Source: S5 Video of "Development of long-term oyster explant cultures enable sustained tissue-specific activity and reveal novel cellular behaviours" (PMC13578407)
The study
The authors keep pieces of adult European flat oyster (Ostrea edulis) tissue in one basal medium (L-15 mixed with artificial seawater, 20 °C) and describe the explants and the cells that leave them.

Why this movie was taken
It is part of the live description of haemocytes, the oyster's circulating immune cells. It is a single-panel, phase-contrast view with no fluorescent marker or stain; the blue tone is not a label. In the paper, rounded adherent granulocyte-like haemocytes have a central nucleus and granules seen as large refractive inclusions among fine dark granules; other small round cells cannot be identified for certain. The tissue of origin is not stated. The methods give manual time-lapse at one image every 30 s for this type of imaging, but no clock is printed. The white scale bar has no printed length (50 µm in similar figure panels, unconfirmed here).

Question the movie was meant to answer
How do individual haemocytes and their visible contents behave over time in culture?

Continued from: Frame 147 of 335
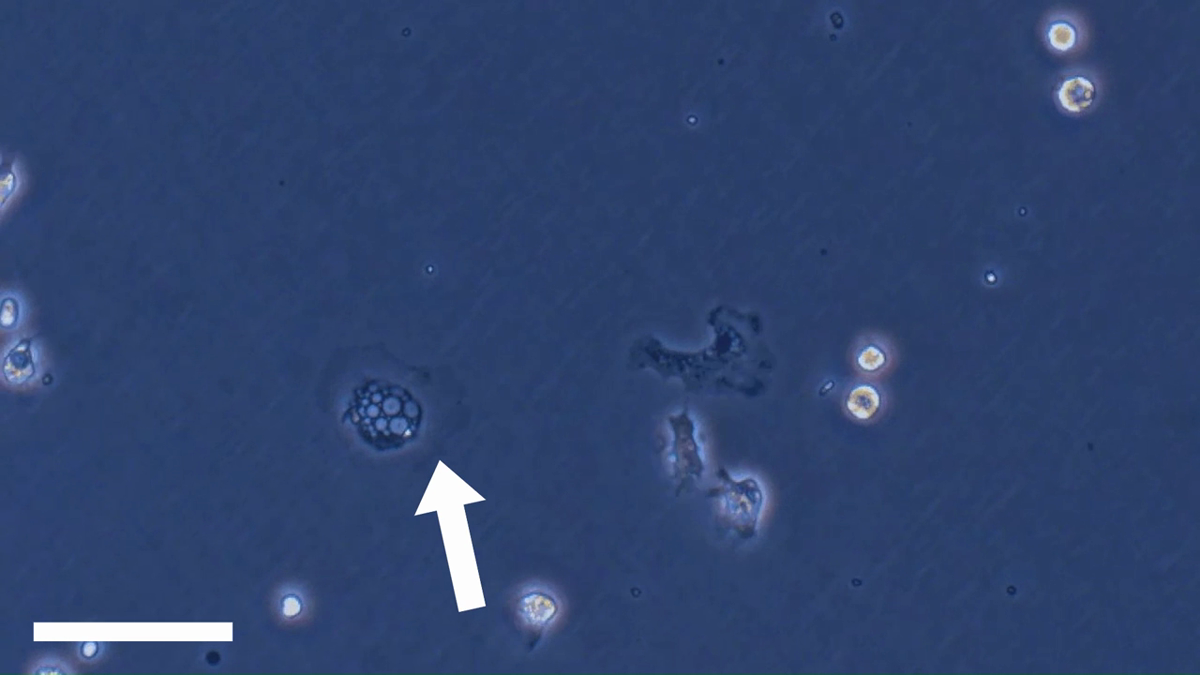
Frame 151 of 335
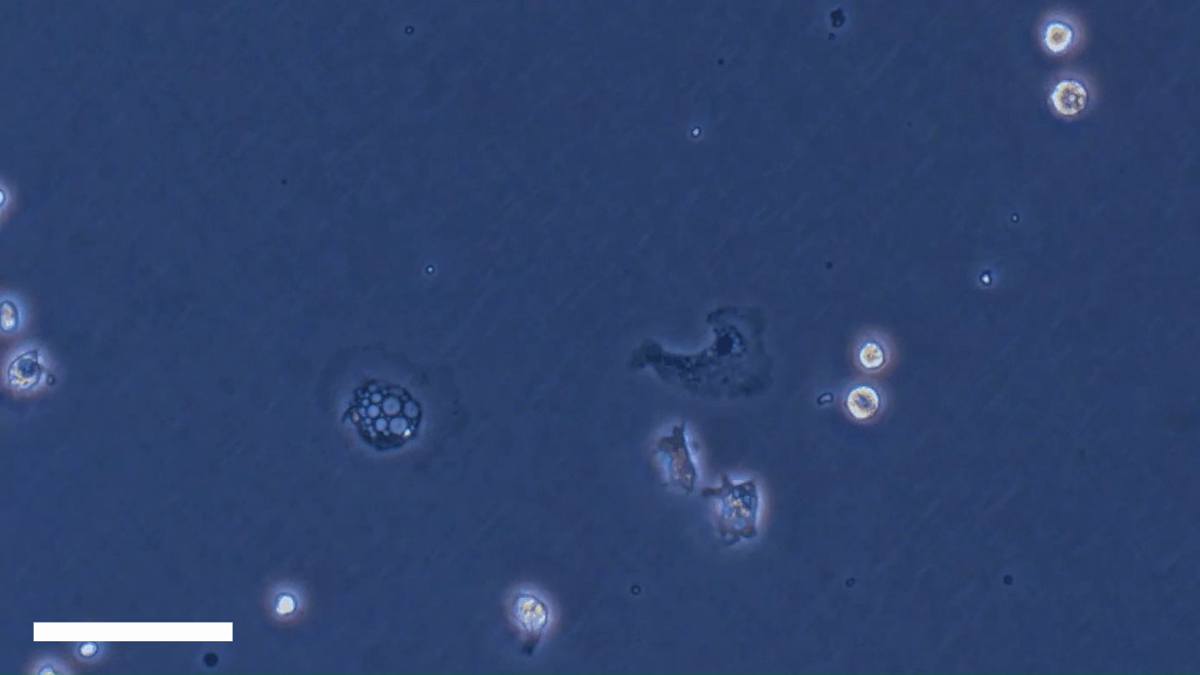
The flattest haemocyte re-spreads its convex side: the separate dark folds around its margin give way to one nearly continuous thin sheet. The granules and probable nucleus stay in place and the concave edge holds, so probably only the actin-rich edge is remodelled, with ruffles relaxing or new lamella filling in between them.

The angular cell withdraws the fine tip it had pointed at this cell, leaving a clear gap, and becomes shorter and more angular. Its advance has stalled, and any contact did not last. Its other end now lies almost against the neighbour's short arms, but a gap is still visible. The neighbour spreads from a rounded body into a block with spiky corners, its inclusions and small vacuole-like bodies still inside.

The central granular cell shifts slightly toward its thickening projection, modestly supporting the reading of a leading pseudopod. The vacuolated cell keeps its position and vacuole pattern.

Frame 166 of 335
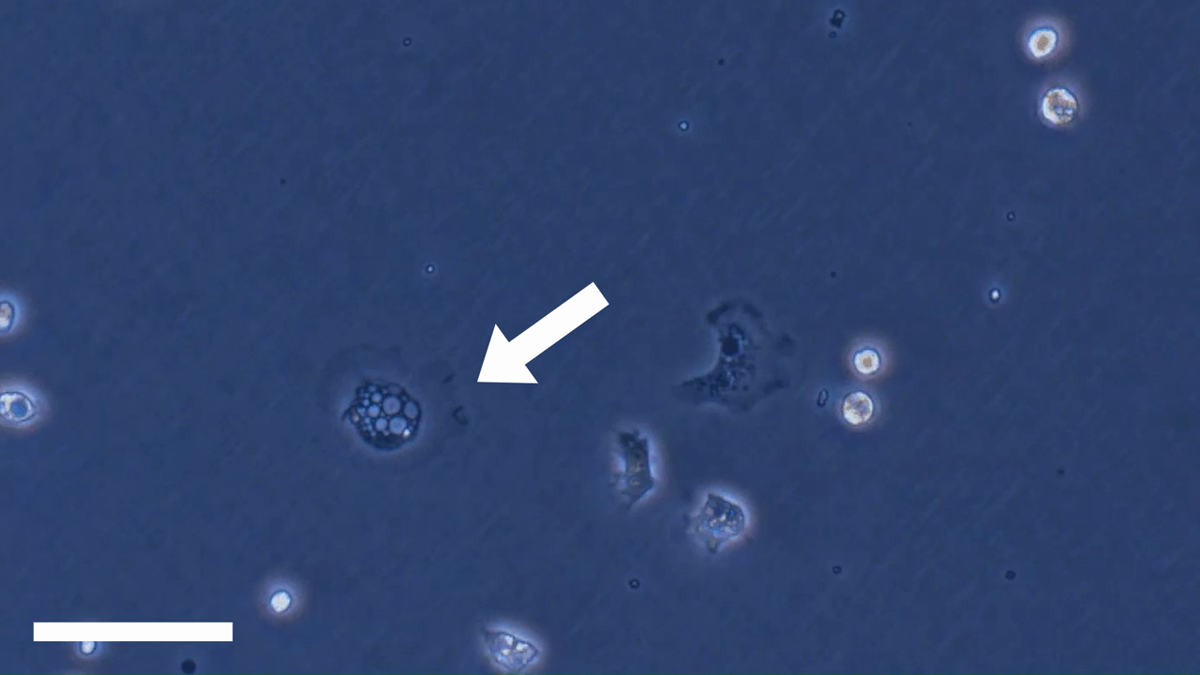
The flattest haemocyte abruptly lets go at one tip. Its long lobe toward the vacuolated cell holds, then collapses into a thick, dark stub that thins to a short point, probably as adhesions fail under actomyosin tension. Meanwhile its convex side spreads farther, with dark folds at the rim, and granules gather around the nearly stationary probable nucleus. Retraction opposite a spreading edge resembles a crawling step, but the cell body has scarcely advanced.

The angular cell and its neighbour point their tips at each other until only a hairline gap can be made out, then both withdraw those arms. The angular cell flattens and moves away, and the neighbour rounds up with its inclusions still inside. A touch too fine to see might trigger this retreat, but their independent shape cycles could also produce it.

The central granular cell flattens and crawls almost out of view on the side of its earlier projection, further supporting a leading pseudopod. In the vacuolated cell, folds reappear at the lamellar margin where the authors' arrow now points, and one curves into a C around a clear space, as the fold behind the first probable gulp did. The vacuoles stay unchanged.

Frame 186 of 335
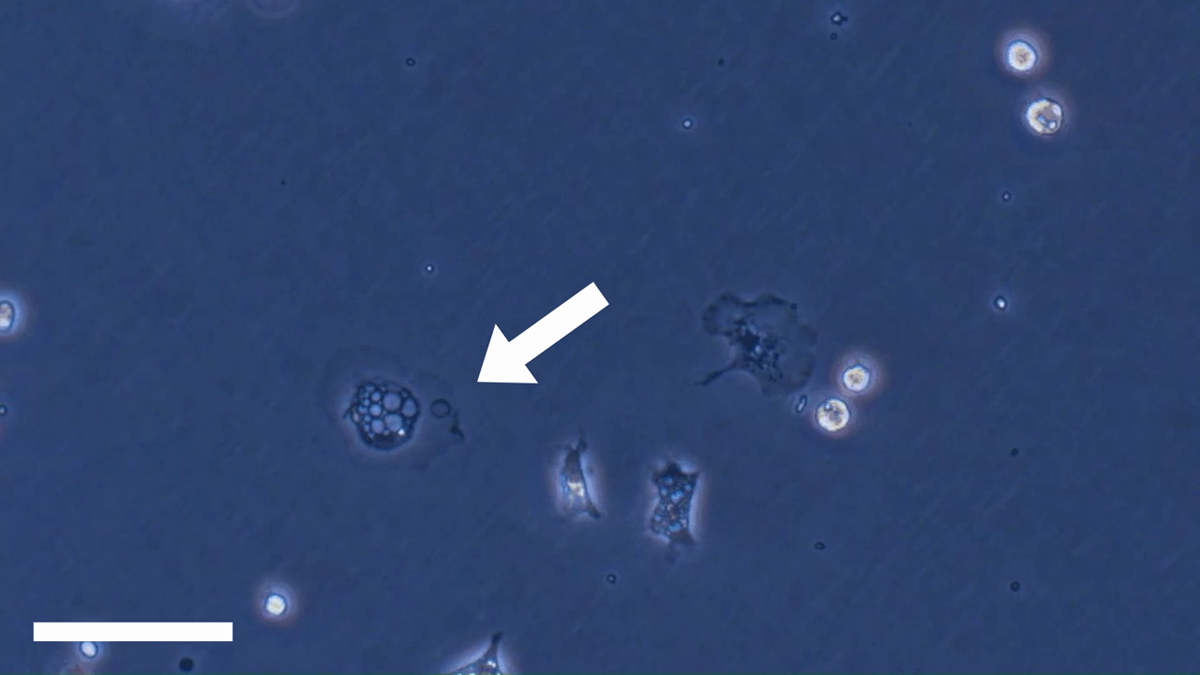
The vacuolated haemocyte probably takes in a second, larger gulp of medium. Next to the authors' arrow, the C-shaped fold in its thin lamella closes into a ring around a clear space early in the interval. The ring then shifts toward the body without changing size, about one-twelfth of the scale bar across, while a dark fold trails outward late on. In other cells, actin ruffles close this way during macropinocytosis. A constant outline while moving fits a sealed compartment, and repeated fluid uptake could explain the clear vacuoles better than the phagocytic or degenerative origins suggested at first. An engulfed clear particle is still possible. The ring has not joined the vacuoles, which stay unchanged.

The flattest cell now completes the step it had only prepared: its granular body advances toward the spreading convex side while the opposite stub draws out into a narrow tail.

The angular cell narrows and crawls farther toward the vacuolated cell. Its neighbour travels the same way without touching it and re-spreads into a block, inclusions retained.

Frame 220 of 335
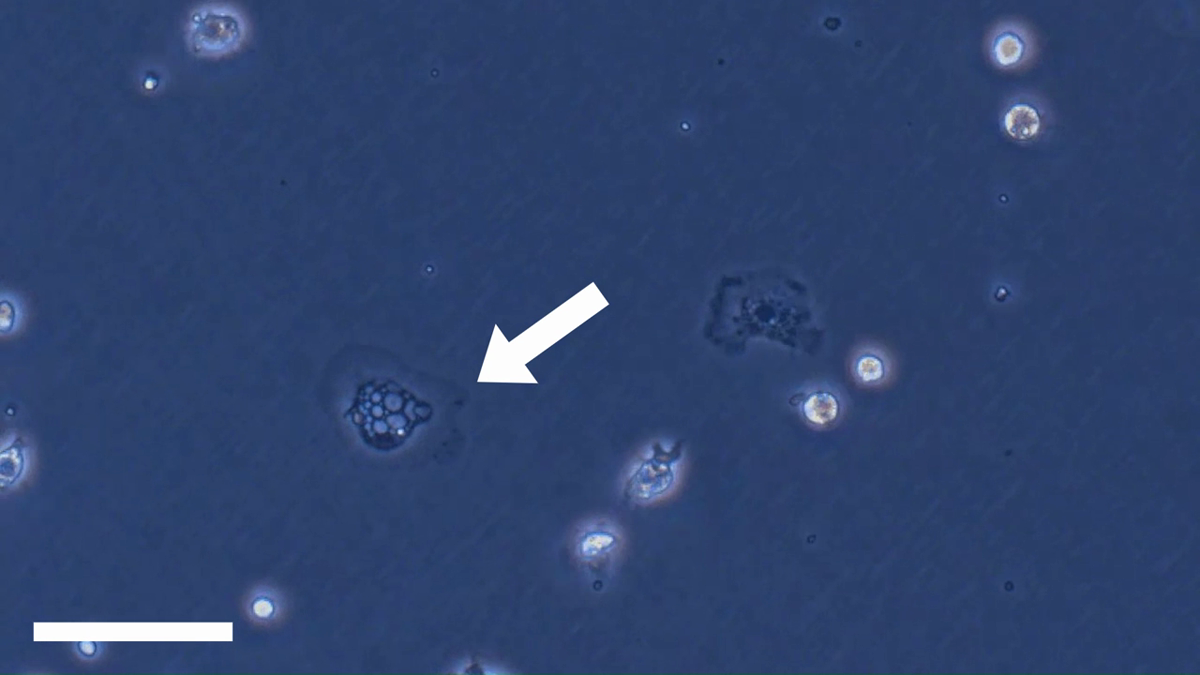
The vacuolated haemocyte carries its larger probable gulp inward and presses it into the vacuole cluster. The ring moves steadily to the body and meets the cluster before mid-interval as a bulge. It then turns clearer inside, while the vacuole behind it is pushed from an oval into a crescent. A compartment that dents its neighbour is closed and firm, which favours a sealed macropinosome over an open ruffle. Inward actin flow or microtubule motors could be moving it; an engulfed particle remains possible. A dark line still separates the two compartments, so they have not fused.

The flattest cell loses its narrow tail early, finishing that step, then sends a lobe toward the round pair and withdraws it late. It ends with ruffled margins and a concave edge around its probable nucleus, its front no longer clear.

The angular cell rounds up beside its neighbour, then turns back from the vacuolated cell and spreads a faint sheet that reaches a small particle; capture is not shown. The neighbour stretches, then pulls in its far end and thickens, inclusions retained. Close proximity again yields no clump.

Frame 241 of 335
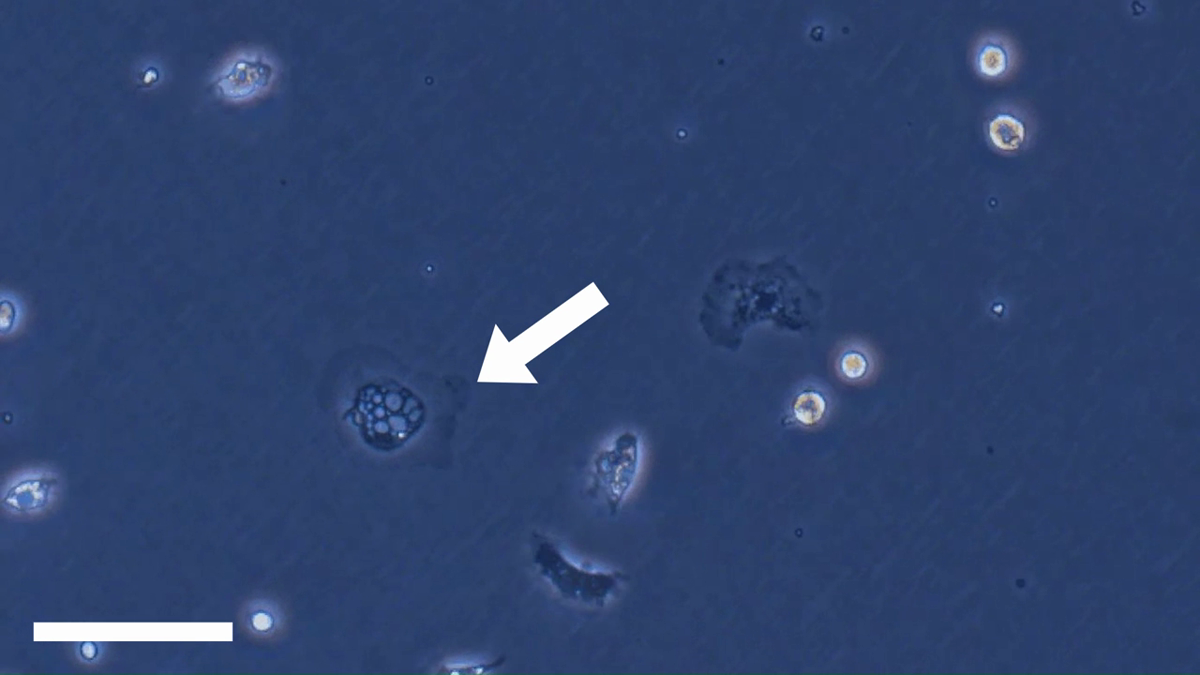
The vacuolated haemocyte packs the probable macropinosome in among its old vacuoles without merging them. The new compartment stays as a bulge with its neighbour bent into a crescent for most of the interval, then slips inside the rounded outline of the cluster. At the end a dark line still separates it from that neighbour, which has begun to recover from its crescent shape, so fusion is not needed to explain the loss of the bulge. The cell meanwhile raises another curved fold at its lamellar margin, which darkens and then breaks up without closing, so not every ruffle yields a ring.

The angular cell flattens from a refractile body into a long, dark crescent and shifts away from its neighbour. Its thin edge covers the small particle early, after which the particle cannot be told apart from the cell; engulfment is possible, but so is overlap. The neighbour withdraws its forked end, flattens and moves toward the vacuolated cell, inclusions retained.

The flattest cell fills its broken margin with a continuous sheet, then ruffles its convex edge again. Near the upper edge, another cell spreads into a bar and rounds up within this interval, again on its own schedule.

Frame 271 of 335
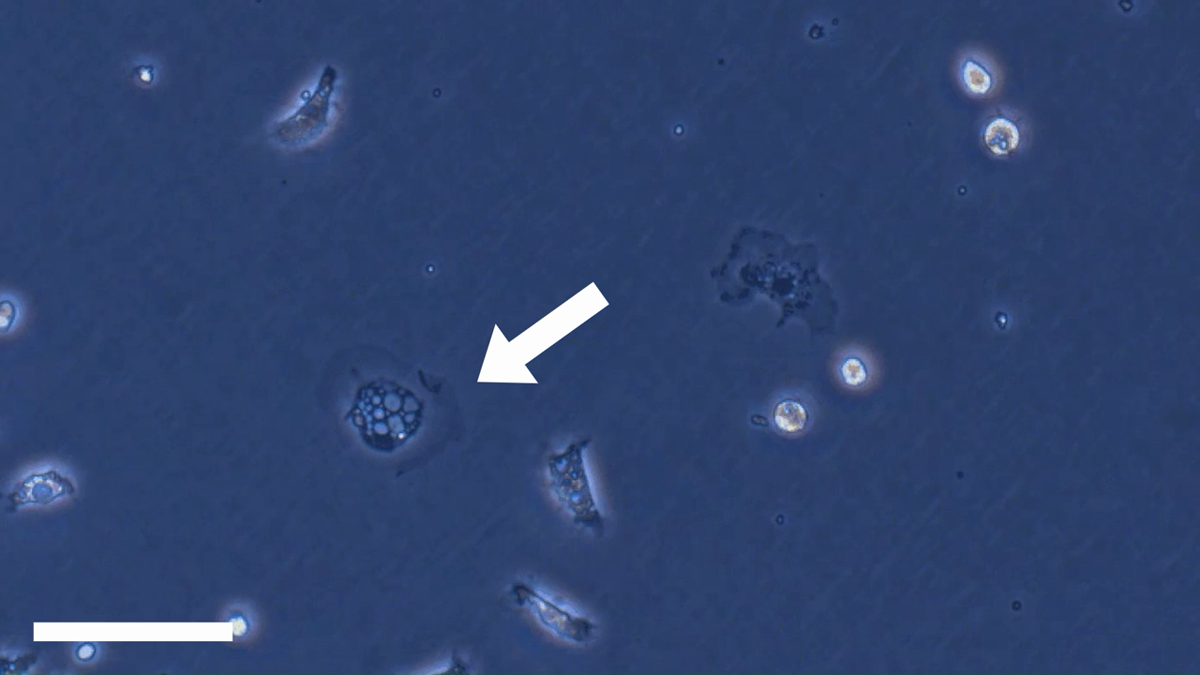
The vacuolated haemocyte lets its newly packed compartment shrink. The compartment rounds up beside its larger neighbour and loses about 40% of its visible area by the end, while the neighbour refills its outline. In mouse macrophages, macropinosomes shrink by losing sodium, chloride and water [PMC9203271]; a tilt out of view could also contribute. New folds darken along the lamellar margin, and one curls and ends nearer the vacuoles, not yet closed.

Two haemocytes now crawl side-on, probably by pushing out actin along one flank while the other stays under actomyosin tension. The granular neighbour first broadens with one long pointed corner, abruptly withdraws that corner near mid-interval and rounds up, then re-spreads with a spiky side leading and a smooth, nearly straight edge behind. Its inclusions stay inside. The angular cell travels roughly the same way with its concave edge behind, then thickens into a refractile spindle, so its flattening was again reversible.

The flattest cell loses the lobe nearest the vacuolated cell, then spreads a thin sheet toward the round pair. Its long-held concave edge disappears, so that tension-bearing margin was temporary too. The cell near the upper edge rounds up, sends out arms and crawls away as a crescent.

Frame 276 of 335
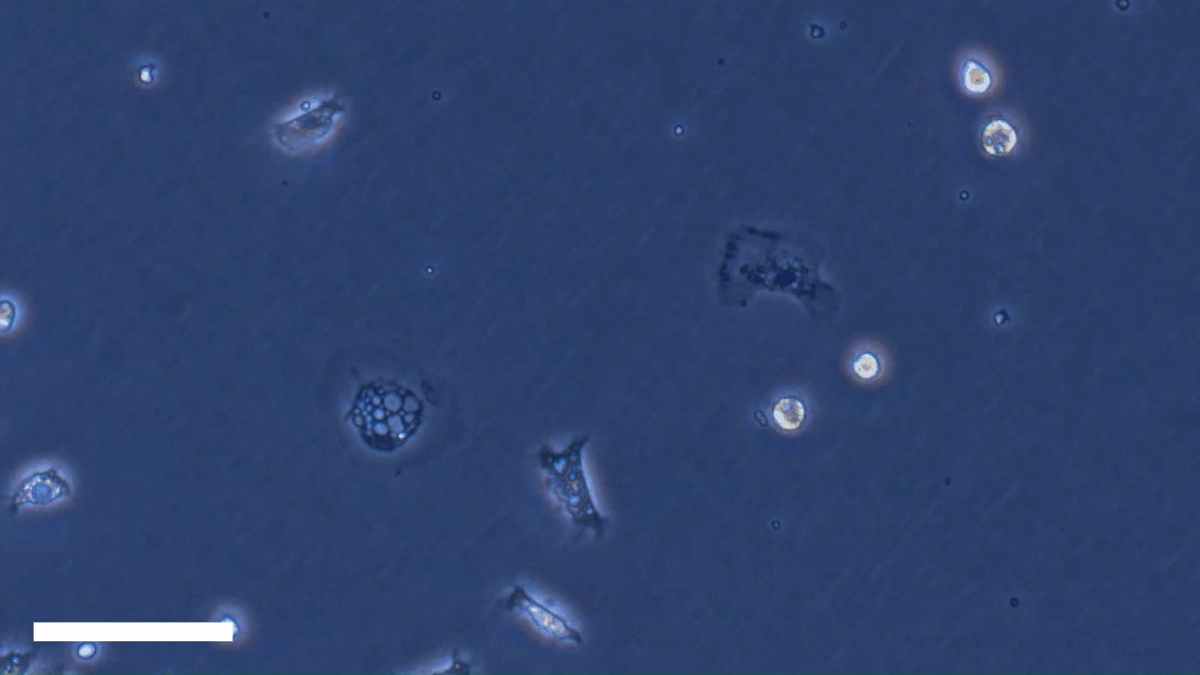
The vacuolated haemocyte curls its inner fold into a loop: a teardrop outline with a clear centre now lies almost against the vacuole cluster, closer than the fold was before. This resembles the stage at which the earlier rings formed, so a third gulp may be under way, but sealing is not shown and the vacuoles are unchanged.

The flattest haemocyte rebuilds its tension-bearing edge: the ragged lobes facing the round pair give way to a smooth concave arc between two anchored corners, probably as actomyosin pulls the margin in between adhesions. Its earlier loss was therefore only a pause. The opposite side squares off with dark folds along the rim, while the granules and probable nucleus stay central. The image holds and then jumps once, so the order of these steps is unseen.

The granular neighbour pushes out a dark corner on its spiky side while its straight rear barely moves, supporting the side-on crawling read earlier; its inclusions remain inside. The angular cell shifts slightly along its long axis, and its trailing end thins to a point, as in rear retraction. The cell near the upper edge withdraws its long horn and shortens.

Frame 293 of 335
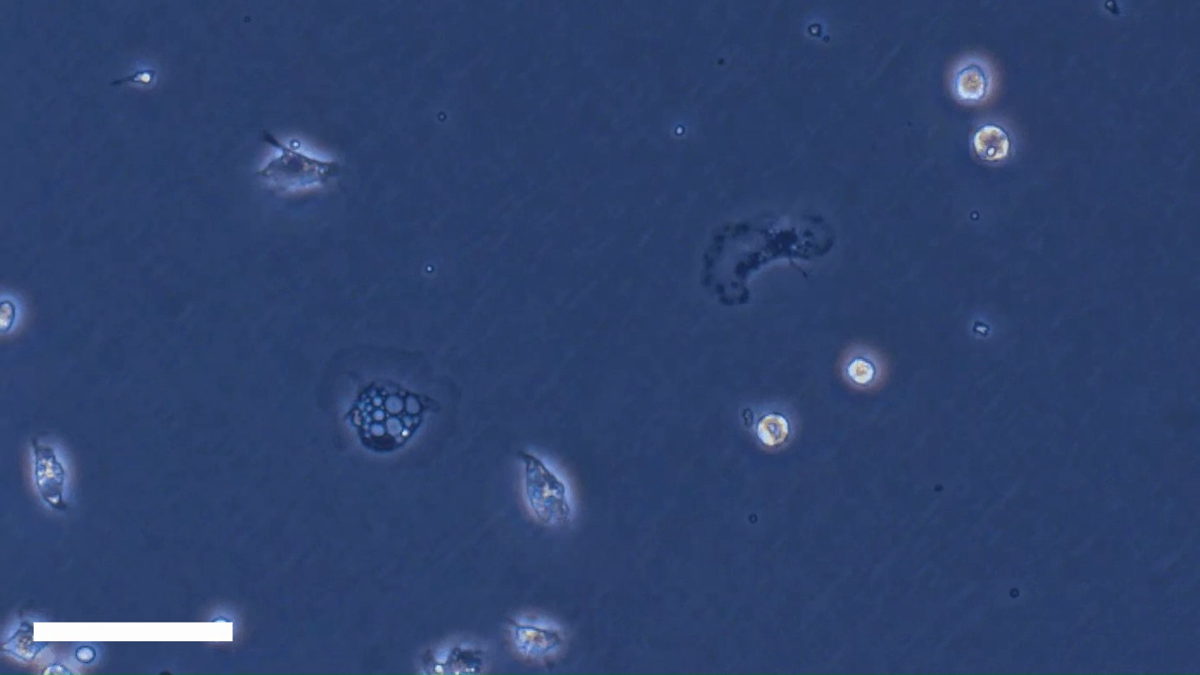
The vacuolated haemocyte brings its third loop to the vacuole cluster. The loop condenses into a dark body, stretches with a tail pointing outward, and ends against the cluster as a clear-centred outline that draws the cell body into a corner. That is the route the earlier probable macropinosomes took. The second gulp's shrunken compartment meanwhile becomes lobed, and two small clear bodies lie there at the end; it may have divided.

The flattest haemocyte releases its rear. It draws the corner facing the round pair into a dark, tapering tail that persists for most of the interval, then collapses into a rounded lobe, leaving one fine thread. That thread is probably a retraction fibre, membrane still stuck where adhesion outlasted actomyosin pull. The opposite lobe curls and darkens in beads along its rim.

The granular neighbour loses its spiky corners, narrows, and late on thickens into a refractile, one-pointed body, shifting toward the vacuolated cell. Its inclusions become harder to resolve, probably because the cell is thicker. The angular cell rounds up early, then re-spreads farther from it.

The cell near the upper edge crawls smooth-edge first, and a small particle follows in its concave rear, farther than loose particles drift. It is probably tethered to the surface; uptake is not shown.

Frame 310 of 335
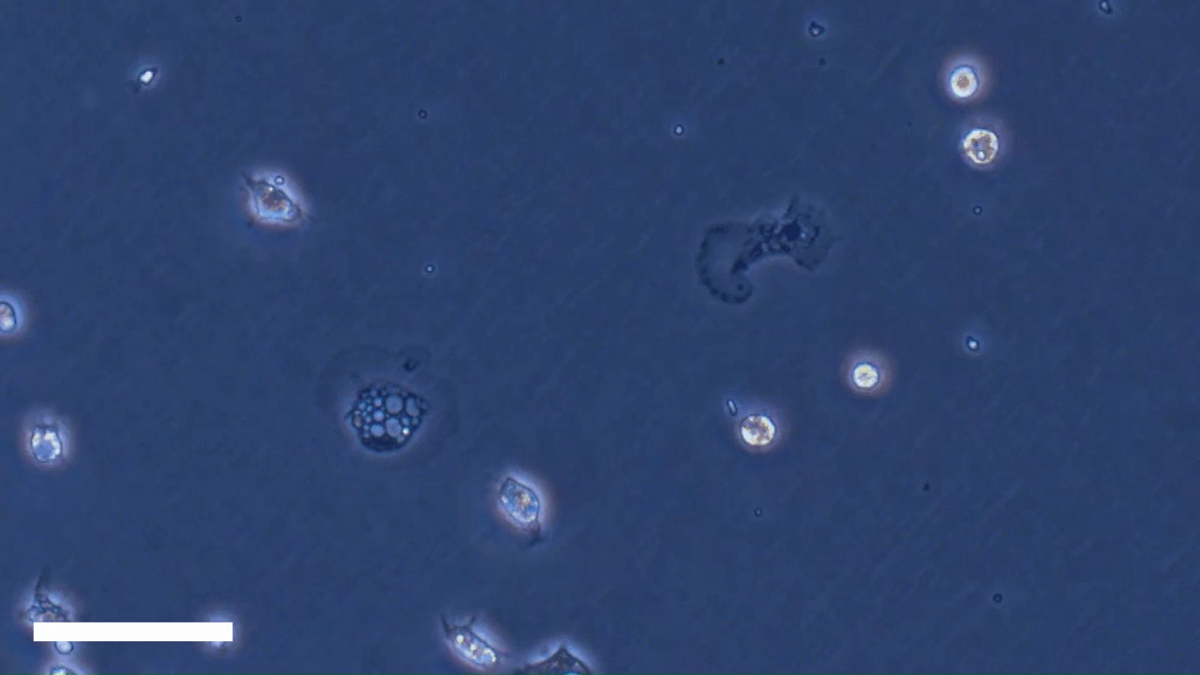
The vacuolated haemocyte packs in its third probable gulp while starting another. The small outline at the corner of the cluster moves inward and dents the vacuole behind it, as the second gulp did, and the corner shrinks; the line between them stays visible, so fusion is not shown. Elsewhere, a small dark fold appears early in its lamella, persists as a C, and has almost closed into a ring by the end. Curling actin ruffles would produce this sequence, but sealing of the new ring is not shown, and an earlier fold here broke up.

The flattest cell re-spreads its collapsed rear lobe into a ragged fan and loses the probable retraction fibre, while its opposite lobe thins and hooks inward. Its rear release was therefore another reversible cycle, with little net advance.

The granular neighbour keeps creeping toward the vacuolated cell, retracting its upper point and leaving a short trailing tail; its inclusions are clear again, so they were hidden rather than lost. The angular cell flattens into a triangle and moves partly out of view, nearly touching another granular cell.

The upper-edge cell thickens into a spindle and moves on with its particle still alongside but outside its body, which supports tethering without uptake.

